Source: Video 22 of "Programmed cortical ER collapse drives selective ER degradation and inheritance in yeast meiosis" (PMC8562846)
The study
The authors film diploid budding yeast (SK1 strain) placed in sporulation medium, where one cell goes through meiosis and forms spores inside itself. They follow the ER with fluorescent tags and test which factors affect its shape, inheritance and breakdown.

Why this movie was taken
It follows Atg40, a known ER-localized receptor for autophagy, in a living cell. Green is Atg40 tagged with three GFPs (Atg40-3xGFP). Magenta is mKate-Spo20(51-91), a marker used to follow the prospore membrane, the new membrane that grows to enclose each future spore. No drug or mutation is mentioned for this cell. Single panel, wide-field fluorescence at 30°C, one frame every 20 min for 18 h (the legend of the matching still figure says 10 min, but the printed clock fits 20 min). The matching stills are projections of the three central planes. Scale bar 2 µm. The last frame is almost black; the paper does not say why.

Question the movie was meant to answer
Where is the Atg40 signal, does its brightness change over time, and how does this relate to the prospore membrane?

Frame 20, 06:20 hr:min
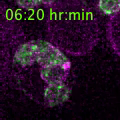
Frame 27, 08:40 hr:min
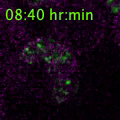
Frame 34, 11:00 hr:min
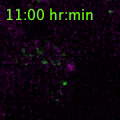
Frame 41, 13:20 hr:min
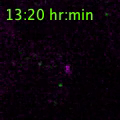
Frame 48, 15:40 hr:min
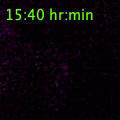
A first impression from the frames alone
One compact, long-lived Atg40 focus outlasts nearly all other Atg40, and a second sporulating cell has one too. Frames: a focus traceable from about 06:20 becomes compact by 08:00, keeps its position apart from field drift, stands out while surrounding fine signal disappears, and recurs until about 17:40. The neighbouring sporulating cell also keeps a single compact focus from about 08:00. Uniform bleaching of evenly distributed receptor does not produce this. Inference: it could be a stalled autophagic body, a tightly packed ER whorl, an aggregate of the triple-GFP tag, or an autofluorescent body. Its recurrence in two cells makes a random speck less likely.

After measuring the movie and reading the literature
A bright Atg40 speck outlasts the fading ER
In one filmed yeast cell making spores, most of a fading ER-recycling receptor disappears within a few hours, but one tight speck at a spore stays nearly as bright for about five hours and can be followed until about hour 17, with a few dimmer specks also lingering.

The cause cannot be tested here: no other video shows Atg40, an untagged cell, or Atg8 and a vacuole marker with it. What can be tested is whether the focus exists.

Atg40 marks ER for autophagy. In this sporulating cell it rises as the ER collapses and then fades, as the paper reports. In 1 of 1 fully visible sporulating cell, a compact focus survives that fading. From about 07:00 it sits at the upper edge of the end spore and moves only with the field. Between 06:20 and 11:40 the rest of the cell's green drops about twelvefold, while the focus loses about a third of its peak. The strongest test is rank: two puncta were brighter at 07:00, and by 11:40 they kept 9% and 15% of their intensity against its 86%. Uniform bleaching or contrast settings cannot reverse order. Trackers in empty field do not reproduce it.

Several measurements narrow the first reader's claim. Some dimmer spots also persist, 4 of 25 keep their local contrast, and one outshines the main focus at 17:00. Trackers merge, so 17 starting puncta end on about 11 spots. The continuous trace ends near 17:00; the 17:40 spot is displaced and only possibly the same. A neighbour keeps a compact focus, but most of it is out of frame. The focus carries weak red signal, no stronger relative to green than most other puncta, so autofluorescence is not excluded. Deconvolution and zero-clipping make the surroundings look emptier than they were.

Overlay on the earlier membrane outline puts the focus inside or on the end spore. Green at the mother-cell rim disappears by about 08:20 while the focus does not change. The paper attributes loss of rim ER to released vacuolar proteases; applying that here is inference, since general fading happens at the same time. Atg40 gathers at autophagosome formation sites and the paper shows Atg8 on ER spots at 7 h. A slowly cleared autophagic assembly is my favourite at about 55%; a triple-GFP aggregate is the main rival.

The paper does not report the foci: Fig. 6E stops at 140 min. The nearest published event is an inherited Hsp104 punctum persisting in a mature gamete. What is left as new is small: long-lived Atg40-3xGFP spots at spores, in one cell and part of another. A second Atg40 tag, Atg8, a spore-vacuole marker and untagged cells would decide it.

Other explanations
(a) Aggregate caused by the triple-GFP tag, about 27%. For: near-resolution size, slow decay. Against: Atg40-3xGFP puncta in vegetative cells meet Atg11 in a regulated way, so puncta are not purely a tag product. Untested here. (b) GFP in a spore vacuole or protease-resistant autophagic body: included in the favoured class and not separable. For: free GFP resists vacuolar proteases; spore vacuoles do not lyse. Against: about 0.35 µm is small for a vacuole lumen. (c) Autofluorescent body, about 12%. For: no untagged control; slow decay; weak coincident red whose ratio to green rises late (0.13 at frame 22, 0.26 at 36). Against: the ratio is no higher than in most other green puncta of the same frames, and the focus emerges from the Atg40 puncta population. (d) Display, bleaching or deconvolution artefact alone, about 6%. Uniform fading is excluded by the rank change. Constrained deconvolution and zero-clipping (67% zero pixels in the cell box at frame 36) exaggerate how empty the surroundings look; local focus drift of the other puncta could remove some of them, but not follow one spot for 9 h. (e) ER whorl: possible within the favoured class, untested.

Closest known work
Nearest: PMC6711709 (opened): aggregates left outside gametes vanish at vacuole lysis, but a rare inherited Hsp104 punctum persisted after gamete maturation. Same: a compact body associated with a spore that lasts. Differs: Hsp104 aggregate of an aged cell, not an ER-phagy receptor. PMC7335187 (opened): Atg40 puncta with Atg1/Atg8; vegetative cells, no hours-long persistence in the passages read. PMC8833162 (opened): Atg40-3xGFP puncta with Atg11; vegetative. PMC13720134 (opened): Atg39/Atg40 ER-phagy needed for gametogenic rejuvenation; no Atg40 localisation in the passages read. PMC4163648 (abstract only): ER whorls in stressed vegetative yeast. Left as new: only the hours-long persistence of Atg40-3xGFP spots at spores, in one cell and part of a second.

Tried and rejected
Uniform bleaching or display threshold: rejected by rank change. Random speck: rejected by 2,000 empty-field trackers. Fixed camera or compression spot: rejected, it moves with field drift. Bleed-through from the magenta blob: rejected, the blob is 17-21 px away. 'No magenta at all', which I first wrote: corrected, there is weak coincident signal comparable with other puncta. Strictly single focus: rejected. Persistence test in other ER tags: inconclusive, because trackers jump to nearby ER rings where ER stays bright.

